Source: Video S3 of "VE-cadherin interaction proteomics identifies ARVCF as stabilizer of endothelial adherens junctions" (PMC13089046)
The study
The authors use proteomics, imaging and knockdown in cultured human umbilical vein endothelial cells (HUVECs) to study proteins associated with VE-cadherin, the adhesion protein of endothelial adherens junctions. One of them is ARVCF, an armadillo-repeat protein related to p120-catenin.

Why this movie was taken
To follow ARVCF in living cells at cell-cell contacts. HUVECs carry lentiviral GFP-tagged human ARVCF and are filmed by widefield fluorescence; no knockdown or drug is mentioned for this movie. One grayscale panel, labelled GFP-ARVCF, apparently with inverted contrast (darker = more GFP signal). No other marker is shown, so cells with little or no GFP-ARVCF may not be visible, and a pale area is not necessarily cell-free. The printed clock runs from 00:00 to 30:00 over 181 frames, probably min:s, which gives about 10 s per frame; the caption instead says 30 s per frame, so the interval is uncertain. No scale bar is visible in the frames supplied.

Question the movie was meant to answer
Where is GFP-ARVCF in the cells, and does its distribution at cell-cell contacts change over time?

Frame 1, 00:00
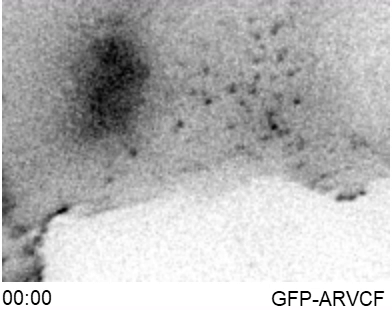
ARVCF, like its relative p120-catenin, is known to bind the juxtamembrane part of the cadherin tail. p120 held there covers an endocytic signal and keeps VE-cadherin at the surface. ARVCF may do the same, while actin pulls on the junction through β- and α-catenin. Endothelial junctions are constantly remodelled even in an undisturbed monolayer, so the movie asks whether ARVCF stays put at contacts or is redistributed as they change.

At the start, one large HUVEC holds GFP-ARVCF in several pools. Much of it is spread through the cytoplasm, which suggests more tagged protein than there are cadherin tails to bind it. The densest, diffuse signal probably marks the nucleus or the thick cell body around it; widefield imaging adds up thickness, so this need not mean enrichment. Scattered puncta could be endocytic or secretory vesicles, or small cadherin clusters at the surface; without a second marker they cannot be told apart.

Along the cell's margin, ARVCF is concentrated only in short segments, at the corner near the signal-rich region at lower left and at a projecting tip on the right, while the long edge between them carries little. The pale region beyond may hold a non-expressing neighbour, making these segments probable adherens junctions, or it may be a gap.

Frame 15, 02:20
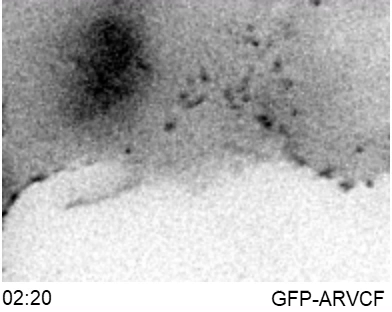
The HUVEC is giving up ground at its lower-left margin, and ARVCF travels with the moving edge. The ARVCF-rich border retreats until its lower part leaves the field, while most interior puncta hardly move. As it moves, a ragged, broad band becomes a smooth, narrow arc, as expected if a junction is pulled taut, though tension is not measured here. The signal-rich cell body also draws away from the margin, by about a fifth of its own length. Because the puncta stay behind, the nucleus or thick cytoplasm is probably moving within the cell, rather than the whole field drifting.

Beside this corner, the cytoplasm first pales, then a bay opens behind the old edge, leaving a thin ARVCF-positive strip. The lamella has probably thinned and withdrawn around it. ARVCF clusters then line the inner side of the bay, so the new margin acquires ARVCF within about two minutes by the printed clock, either recruited from the cytoplasm or slid along from the corner. An unlabelled neighbour advancing into this space would look similar.

On the right, short streaks behind the tip give way to a row of clusters along the edge, suggesting local regrouping.

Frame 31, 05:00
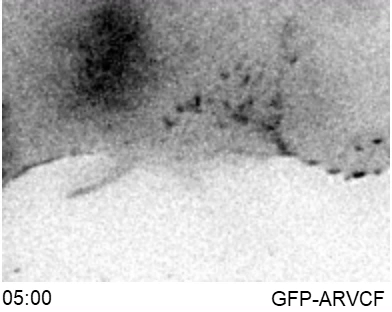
ARVCF clusters inside the expressing area are gathering into an ordered pattern, which changes how I read them. Scattered puncta partly give way to a denser, branching group. From the margin a denser chain now runs inward, and a faint line continues beyond it, which independently moving vesicles would not readily produce. Probably this is a contact, or a zone of overlap, between two GFP-ARVCF cells, so the first note's "one large HUVEC" may be wrong. In other endothelial cultures, VE-cadherin clusters take such a planar arrangement where cells overlap (PMC7815704). Clusters sliding along actin, or local assembly and loss, could both reorganise it, and some puncta may still be vesicles.

At the lower-left margin, separate ARVCF clusters become a thin, nearly continuous line as the edge straightens and retreats inward, further than the right tip does, while the main interior clusters hardly shift. This fits a junction under tension. The signal-rich cell body keeps withdrawing from the margin. The ARVCF-positive strip persists, so it is a fairly stable attachment or remnant. Clusters at the right tip elongate along the edge. The rearrangement builds gradually without the whole image becoming sharper, so refocusing is an unlikely cause.

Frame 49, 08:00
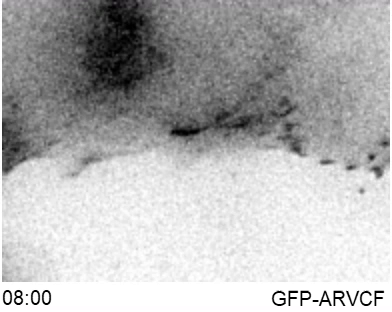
The contact between the two presumed cells is being rebuilt from a network into a line. ARVCF clusters nearest the signal-rich cell body elongate, align roughly parallel to the margin and merge into a dense plaque. Much of the central mesh then condenses into streaks continuing from it, fastest near the end. Clusters move toward the margin while the cell body shifts slightly the other way, so drift cannot explain this.

An oblique, ARVCF-dotted border also appears and sweeps toward the plaque, with denser cytoplasm behind it. This strengthens the overlap reading: one cell's edge is probably sliding over its neighbour, compacting cadherin–ARVCF clusters, perhaps by actin flow. Fresh recruitment could add to the plaque.

At the lower-left corner, faint cytoplasm refills the bay and the strip shortens, so my "fairly stable attachment" was overstated. At the right tip, clusters regroup and one punctum lies beyond the visible margin, possibly on a thin retraction fibre or inside a neighbour.

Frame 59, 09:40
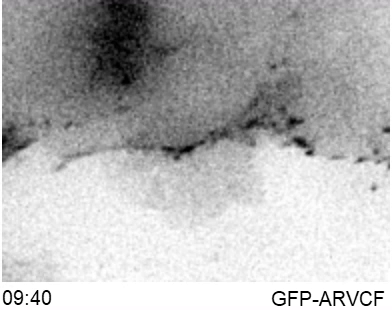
The signal-rich HUVEC, or its presumed partner, pushes a thin lamella past the contact while ARVCF-rich adhesions stay behind its front. Cytoplasm starts to bulge beside the plaque by about 08:20, then fans out within about a minute and is still advancing at 09:40. Its faint signal and broad rounded front suggest a flat, actin-driven protrusion; similar Arp2/3-driven lamellipodia, known as JAILs, arise at other endothelial junctions, usually 1–5 µm in size (PMC7815704). This one is already broader than the dense cell body, so it may resemble the large JAILs at the poles of migrating endothelial cells (PMC5738342). No ARVCF clusters line its front, so no ARVCF-rich adhesion has formed there yet, and the lamella could be crossing bare substrate or an unlabelled neighbour.

Meanwhile the plaque and the denser cytoplasm behind it keep advancing until they meet the old margin. The plaque joins the thin strip on its left and the condensing mesh on its right in a beaded line, supporting compaction of the overlap. Toward the right, separate clusters and an oblique band persist, so remodelling is incomplete. The left corner retracts slightly, while farther down on that side a faint rounded sheet enters the pale region and partly fades, probably a lamella of another weakly labelled cell outside the view.

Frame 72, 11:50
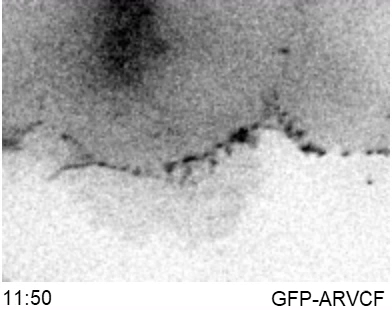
The protruding HUVEC now builds a small ARVCF network on the lamella side of the contact, the reverse of the earlier compaction. The plaque first tightens into a line; then clusters appear beneath it, form a loop-like mesh, and persist as short spurs while the line breaks into segments. The clusters may have split from the plaque or assembled from the cytoplasmic pool. In JAILs at other endothelial junctions, new VE-cadherin plaques form only where the lamella overlaps a neighbour (PMC7815704), so an unlabelled cell beneath now seems likelier than bare substrate, though unproven.

The lamella itself advances until about 10:10, spreads sideways toward the lower-left corner and becomes lobed, then stalls and fades, its right flank withdrawing. ARVCF still stays near its base rather than its front.

To the right, the dense overlap wedge narrows to a line and shrinks as ARVCF packs into a new plaque beside the notch, so compaction continues there. At the left, the row of puncta inside the bay fades, and an oblique ARVCF line later joins the strip, which bows outward against the small drift, probably as the overlapping edge advances.

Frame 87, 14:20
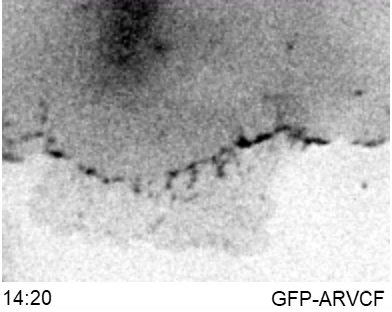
The HUVEC re-extends its lamella, so the stall I described was only a pause. The lamella first surges rightward beneath the notch; its right flank then withdraws and partly recovers, while its left flank spreads more steadily past the lower-left corner. Such fluctuation fits competition between actin assembly and retraction.

ARVCF consolidates behind this protrusion. Beside the notch, short cross-streaks align and merge, the plaque extends toward the apex, and the notch becomes shallower. A thin line running inward from the apex gives way to a faint wedge, suggesting that the overlap is still shifting. At the left, the strip's projecting end disappears, and the oblique line and strip become one beaded border.

On the lamella side, clusters become longer, separated spurs attached to the junction, perhaps adhesions organised by actin bundles. A few faint puncta and a streak appear farther out, but the front still lacks an ARVCF line. This favours adhesions forming on an unlabelled neighbour, although vesicles could explain the isolated puncta.

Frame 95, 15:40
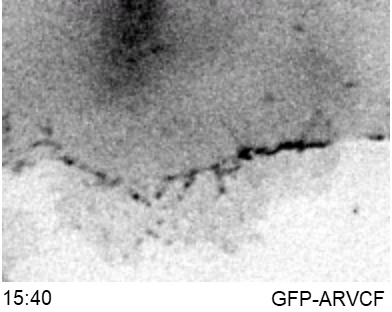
The HUVEC finishes consolidating the contact beside the notch, as the separate ARVCF clusters there become one thick, nearly continuous plaque. The loose clusters right of the apex pack together first; the apex then moves outward and flattens, mostly near the end. Meanwhile the denser cytoplasmic wedge sharpens into a faint arc and shifts rightward, ending near the plaque's far end. This fits an overlapping edge sweeping along the contact, gathering cadherin–ARVCF clusters behind it, though recruitment from the cytoplasm may contribute.

The lamella redistributes rather than simply advancing. Its left and lower-right flanks withdraw, the central front becomes ragged, and a shallow new protrusion spreads beneath the flattened plaque. The leftward expansion I described was therefore transient.

ARVCF spurs elongate and slant near the junction, while faint puncta collect farther out, consistent with more contacts under the lamella. The left border gathers into a straighter beaded line, probably under tension. The isolated punctum beyond the margin moves farther outward, making a fixed retraction-fibre attachment less likely than a vesicle in a weakly expressing neighbour.

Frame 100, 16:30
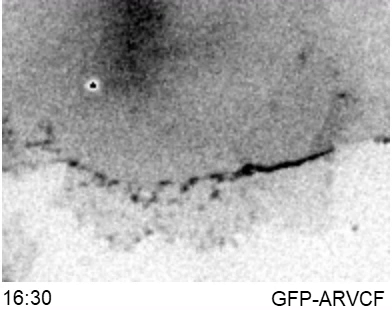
The HUVEC draws its thick ARVCF plaque into a taut-looking line and pushes the junction outward. The knobbly plaque smooths progressively and its inner, thicker end moves outward much more than its far end, while the left border barely shifts, so drift alone cannot explain this. Tension is the likely cause, perhaps with closer packing of cadherin–ARVCF clusters.

To the left, the junction closes on the ARVCF spurs. Their outer ends stay nearly in place while their stalks shorten or vanish, leaving one cluster detached. Those ends may be anchored adhesions being incorporated as the junction advances, although local disassembly could also shorten the spurs.

Beneath the plaque the new protrusion fills out toward its far end, still without an ARVCF-lined front, while the left flank withdraws slightly. The faint cytoplasmic arc now sharpens into a narrow band from the plaque's end to an inner punctum, consistent with an overlapping edge or fold still attached there. The new ringed spot, seen in one frame only, is probably an artefact rather than a vesicle.

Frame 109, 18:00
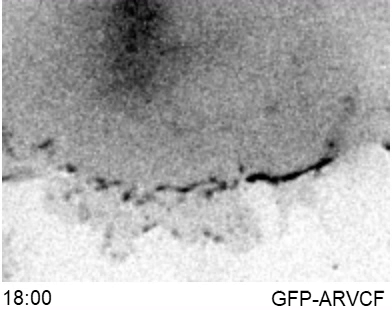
The HUVEC is losing continuity in the junction it had just drawn tight. A thin ARVCF spike first appears on the cell side of the plaque's inner end; the link to the neighbouring clusters then thins, and by 18:00 a small gap separates them. The plaque stays dense but becomes more curved and wavy, perhaps because local tension was released, although uneven actin pulling could also bend it. Left of the gap, former spurs align into a longer line, supporting their incorporation into the junction.

The lamella withdraws beneath the plaque, clearing first beside its inner end and leaving only a faint remnant, so the filling-out I described was brief. Its left part spreads sideways instead, and several ARVCF puncta now lie close to its front, possibly new contacts with an unlabelled neighbour, though still no continuous line.

At the plaque's far end, the cytoplasmic band narrows and gains ARVCF clusters, then blurs, leaving one beside the plaque. This fits an overlap edge gathering adhesions.

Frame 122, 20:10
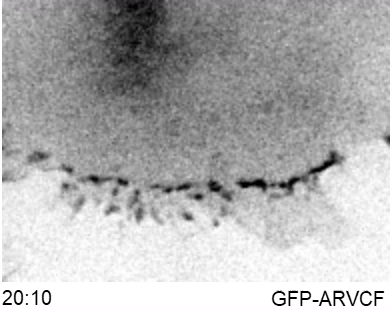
The HUVEC switches where it protrudes: the left lamella pulls back while a new one grows beneath the plaque. The new lamella starts as a narrow point, widens quickly into a rounded lobe by 19:00, then fills the pale notch beside it and slows, its front still without an ARVCF line. As it spreads, the plaque thins near its inner third into a few beads, and small clusters appear just beneath. This repeats the earlier mesh-building and fits JAIL-like remodelling: in other endothelial cells, JAILs start where VE-cadherin is locally sparse and then form new adhesions (PMC7815704). The small gap at the plaque's inner end opened before this lamella grew and stays open, so it could have favoured protrusion. The thinning of the plaque itself overlaps too closely with the lamella to say which drives the other.

On the left, puncta near the withdrawing front become radial, finger-like ARVCF streaks. They are probably adhesions held by a neighbour and pulled by actin bundles, strengthening the unlabelled-neighbour reading; membrane folds or retraction fibres could look similar. The junction behind them straightens.

At the plaque's far end, the adjacent cluster joins the plaque and the faint band disappears, consistent with that overlap being absorbed or withdrawn.

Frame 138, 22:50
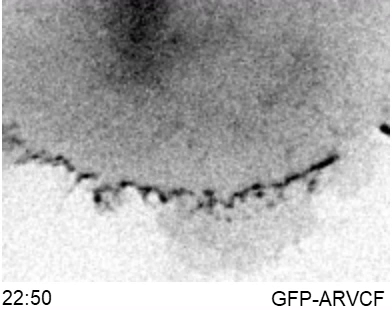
The HUVEC closes the gap in its junction and gathers its left-hand ARVCF fingers back into the border as the lamella there withdraws. The break at the plaque's inner end, open since 18:00, is bridged by about 20:50, and the border runs almost continuously past it until small breaks appear again from about 21:30. On the left, the fingers first shorten and cluster in loops; most then merge with the border or vanish. The few that remain hold the margin in scalloped arches, strengthening the view that they are adhesions resisting contraction, probably on a neighbour. Incorporation and local disassembly could both account for the lost fingers. Farther left, separate clusters link into a beaded border with a faint streak trailing outward, possibly a retraction fibre.

The lamella under the plaque advances again until its front nears the edge of the field at about 22:10, and spreads left while its far flank retreats. ARVCF follows this shift, forming a small mesh and scattered puncta at its new base and loosening the junction there, as expected if protrusion seeds new adhesions, while its front stays unlined.

The plaque's far part, by contrast, straightens into a smooth line, probably tensioned. From about 21:40 a faint second lamella fills the notch beyond its end, toward the right tip.

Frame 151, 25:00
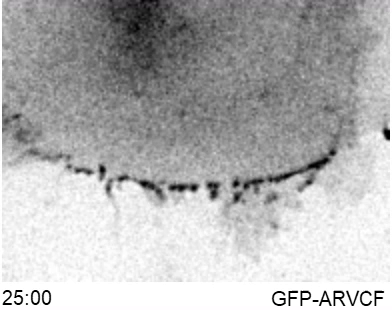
The HUVEC withdraws most of the lamella beneath the plaque and packs the ARVCF mesh at its base back into the junction. The far flank retreats steadily and the left flank clears mostly by 24:30, while the centre holds its ground until then, leaving a wedge that shrinks. Where the lamella has gone, irregular loops align into a straight row of beads; beneath the remaining wedge, ARVCF puncta persist. This timing supports retraction driving compaction. The junction has nevertheless opened at the plaque's inner end: a gap there widens until about 23:30 and remains, somewhat narrower, at 25:00.

Farther left, the looped fingers collapse into one dense cluster by 24:00, then separate into two short bars across the junction. The outer bar trails a thin fibre, probably a retraction fibre or membrane tether under pull, suggesting an attachment resisting withdrawal.

Toward the right tip, denser cytoplasm advances from about 23:00 and gains a sharper edge, joined to the plaque's end by a faint ARVCF line. One cell probably slides over its labelled neighbour again, renewing the overlap. The second lamella shrinks to a remnant at the plaque's end by 23:40, then spreads again from about 24:20, while a nearby spur elongates obliquely.

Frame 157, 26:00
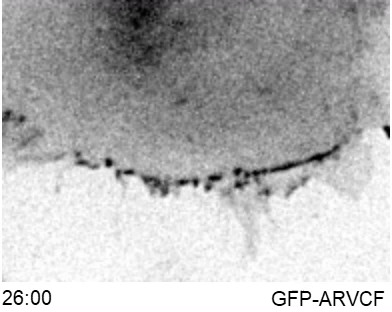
The HUVEC keeps pulling in the lamella beneath the plaque, but its tip holds. The wedge's flanks clear step by step until a tapering strand remains, its end almost where the front had been, as expected if membrane collapses around an anchored point, perhaps on a neighbour or the substrate. The outermost ARVCF punctum fades, while those near the base stay close to the junction.

The left and middle of the junction shift inward more than the small shared drift, and ARVCF compacts there: the outer of the two bars turns into line with the border as its trailing fibre fades, the inner bar rounds up, and a dense cluster builds beside them. The far-left border loses ARVCF and becomes a faint line, so consolidation is uneven. The plaque smooths and straightens, probably under tension.

The second lamella persists with a clearer edge. The nearby ARVCF spur separates from the plaque and lies along a scalloped margin, possibly an adhesion resisting retraction. Farther in, the overlapping edge becomes ragged and still advances over the labelled neighbour, and ARVCF dots appear behind it along the contact, probably adhesions forming within the overlap.

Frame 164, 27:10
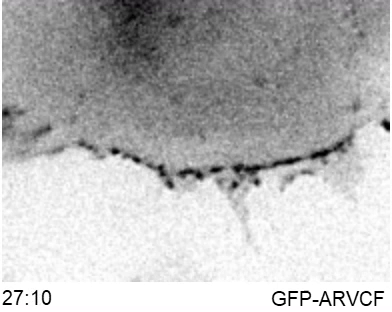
The HUVEC reseals the left half of its junction as the margin contracts. The separate ARVCF bars line up end to end by about 26:40 and form an almost continuous, straight border, which moves inward more than the small shared drift. The dense cluster where this border meets the row beside the plaque moves little beyond the drift, and tightens into a short spur pointing outward. It is probably an anchored adhesion, with tensioned junction on either side. End-to-end alignment fits sliding of existing cadherin–ARVCF clusters, though recruitment could fill the gaps.

The lamellar strand briefly broadens at its tip around 26:20, so its collapse was not steady, then thins into a fibre still reaching nearly as far. ARVCF beads remain at its base, close to the junction.

The second lamella also gives way: its rounded front narrows from about 27:00 and fades. The nearby spur thins into an ARVCF-dotted arch, consistent with adhesions holding a contracting edge, while the plaque's far end extends toward the right tip.

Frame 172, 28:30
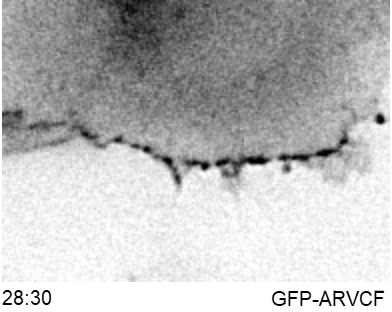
The HUVEC hauls its junction inward, and the ARVCF spur shows where it is still held. The spur's base retreats with the border while its outer end retreats only about a quarter as far and slips sideways toward the plaque, so the spur lengthens into a slender, curved finger pointing outward. This strengthens the anchored-adhesion reading, probably to an unlabelled neighbour, with actin pulling from the cell side, although the hold is not rigid.

The fibre from the collapsed lamella fades back to a short stub, so it has either detached or become too thin to see. ARVCF beads at its base partly join a thickening plaque; the rest round up into a small loop beneath the junction by 28:20. The neighbouring dotted arch also shrinks to one punctum. The plaque remains segmented, so compaction is incomplete.

The second lamella recovers: after narrowing until 27:40, it spreads again toward the right tip, still without an ARVCF-lined front. At the far left, a loose ARVCF streak links to the border by 27:40, leaving two lines bounding a strip of cytoplasm, probably an overlap.

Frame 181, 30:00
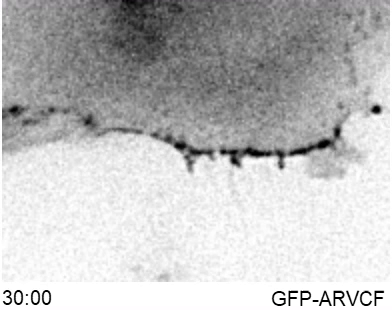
The HUVEC ends the movie still reshaping its junction. Left of the spur, the beaded border becomes a thin, smooth arch, while ARVCF packs into the corner at the spur's base. The margin beside that corner moves inward more than the small shared drift, which fits contraction sliding clusters toward an attachment, although local loss and recruitment could look similar. The spur shortens and shifts toward the plaque, so its anchor yields or slides.

Beneath the plaque, the loop collapses into a compact spur by about 29:20. The nearby punctum becomes a stalk joined to the plaque, whose adjacent gap closes; another gap remains. A thin fibre is visible below the former loop, clearest around 29:20–29:40, either the old retraction fibre pulled into view again or a new filopodium.

On the side of the labelled neighbour, ARVCF puncta multiply where the overlapping edge had passed, and a faint broken line runs between them and the plaque's end. They resemble the scattered puncta at the start of the movie, so a new network of adhesions may be forming in this overlap, though vesicles remain possible. The second lamella loses its outer flank and remains unlined. Overall, ARVCF persists at the contact while its clusters are repeatedly rearranged as the margin protrudes and retracts.

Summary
ARVCF is known to bind cadherin tails (PMC9297370), while actin pulls on and pushes out the membrane around the junction. Here the HUVEC repeatedly rebuilds a contact without losing its ARVCF. At 00:00, ARVCF is diffuse in the cytoplasm, in scattered puncta and in short margin segments, and the cell body is drawing away from the margin. By 05:00 many puncta form a mesh, which by 09:40 becomes a dense plaque at the margin, probably as one labelled cell's edge slides over another and compacts cadherin–ARVCF clusters. The central junction then moves outward until about 22:50, by roughly the length of the dense cell body, and retreats about half as far by 30:00. Thin lamellae push past it (from about 08:20, again from about 18:20). ARVCF spurs and meshes form behind their fronts, and many merge into the junction as the lamellae withdraw. The plaque is smooth and taut-looking at 16:30 and separated from its neighbours by 18:00; that gap closes near 20:50, a wider one opens by 23:30, and it is mostly closed by 27:50. At 30:00 the margin is a mostly continuous ARVCF border with outward spurs, a thin arch and a small lamella, while new puncta scatter over the overlap with the labelled neighbour. Protrusion, contraction and attachment to an unlabelled neighbour would explain this cycle, but actin, tension and that neighbour are not shown.

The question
The movie largely answers this. GFP-ARVCF is concentrated along the cell margin, with a diffuse cytoplasmic pool, and its pattern there clearly changes within minutes: short segments at 00:00, a plaque and mesh at 09:40, a smooth plaque beside spurs at 16:30, a beaded, gapped row at 25:00, and a more continuous, spurred border at 30:00. It is redistributed more than lost. In this movie alone the margin is only a probable adherens junction. In the same study's Video S1, a GFP-ARVCF cell bordered by dark surroundings carries similar marginal lines and spurs, and they disappear after an antibody blocks VE-cadherin binding, so the lines here are probably VE-cadherin contacts with unlabelled cells. Sliding of existing clusters and fresh recruitment cannot be separated, and the tagged protein may be overexpressed. Rates are unreliable because the clock and caption disagree.

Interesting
1. Lamellar fronts stay without a continuous ARVCF line while clusters appear behind them (09:40–16:30, 19:00–25:00). This resembles JAILs, which seed VE-cadherin plaques that join the junction on retraction (PMC7815704), though these lamellae are broad; the pattern is fairly certain, the mechanism moderately so. Test: film ARVCF with VE-cadherin and LifeAct, adding an Arp2/3 inhibitor.

2. Spur tips lag behind the retreating border (27:10–28:30) but slip sideways, and spurs persist at 30:00. They may resemble focal adherens junctions, which are tied to pulling actin bundles (PMC4947187); moderately sure, since retraction fibres could look similar. Test: look for vinculin and VE-cadherin, use differently labelled neighbours, and apply laser cuts or a ROCK inhibitor.

3. Interior puncta and mesh become sparse as the marginal plaque forms (05:00–09:40), and new puncta appear after a later overlap advances (26:40–30:00). Overlap may repeatedly create a network that is then compacted into a line. I am less sure, because some puncta may be vesicles. Test: photoconvert tagged ARVCF in the mesh and follow it, with an endosome marker and z-stacks.

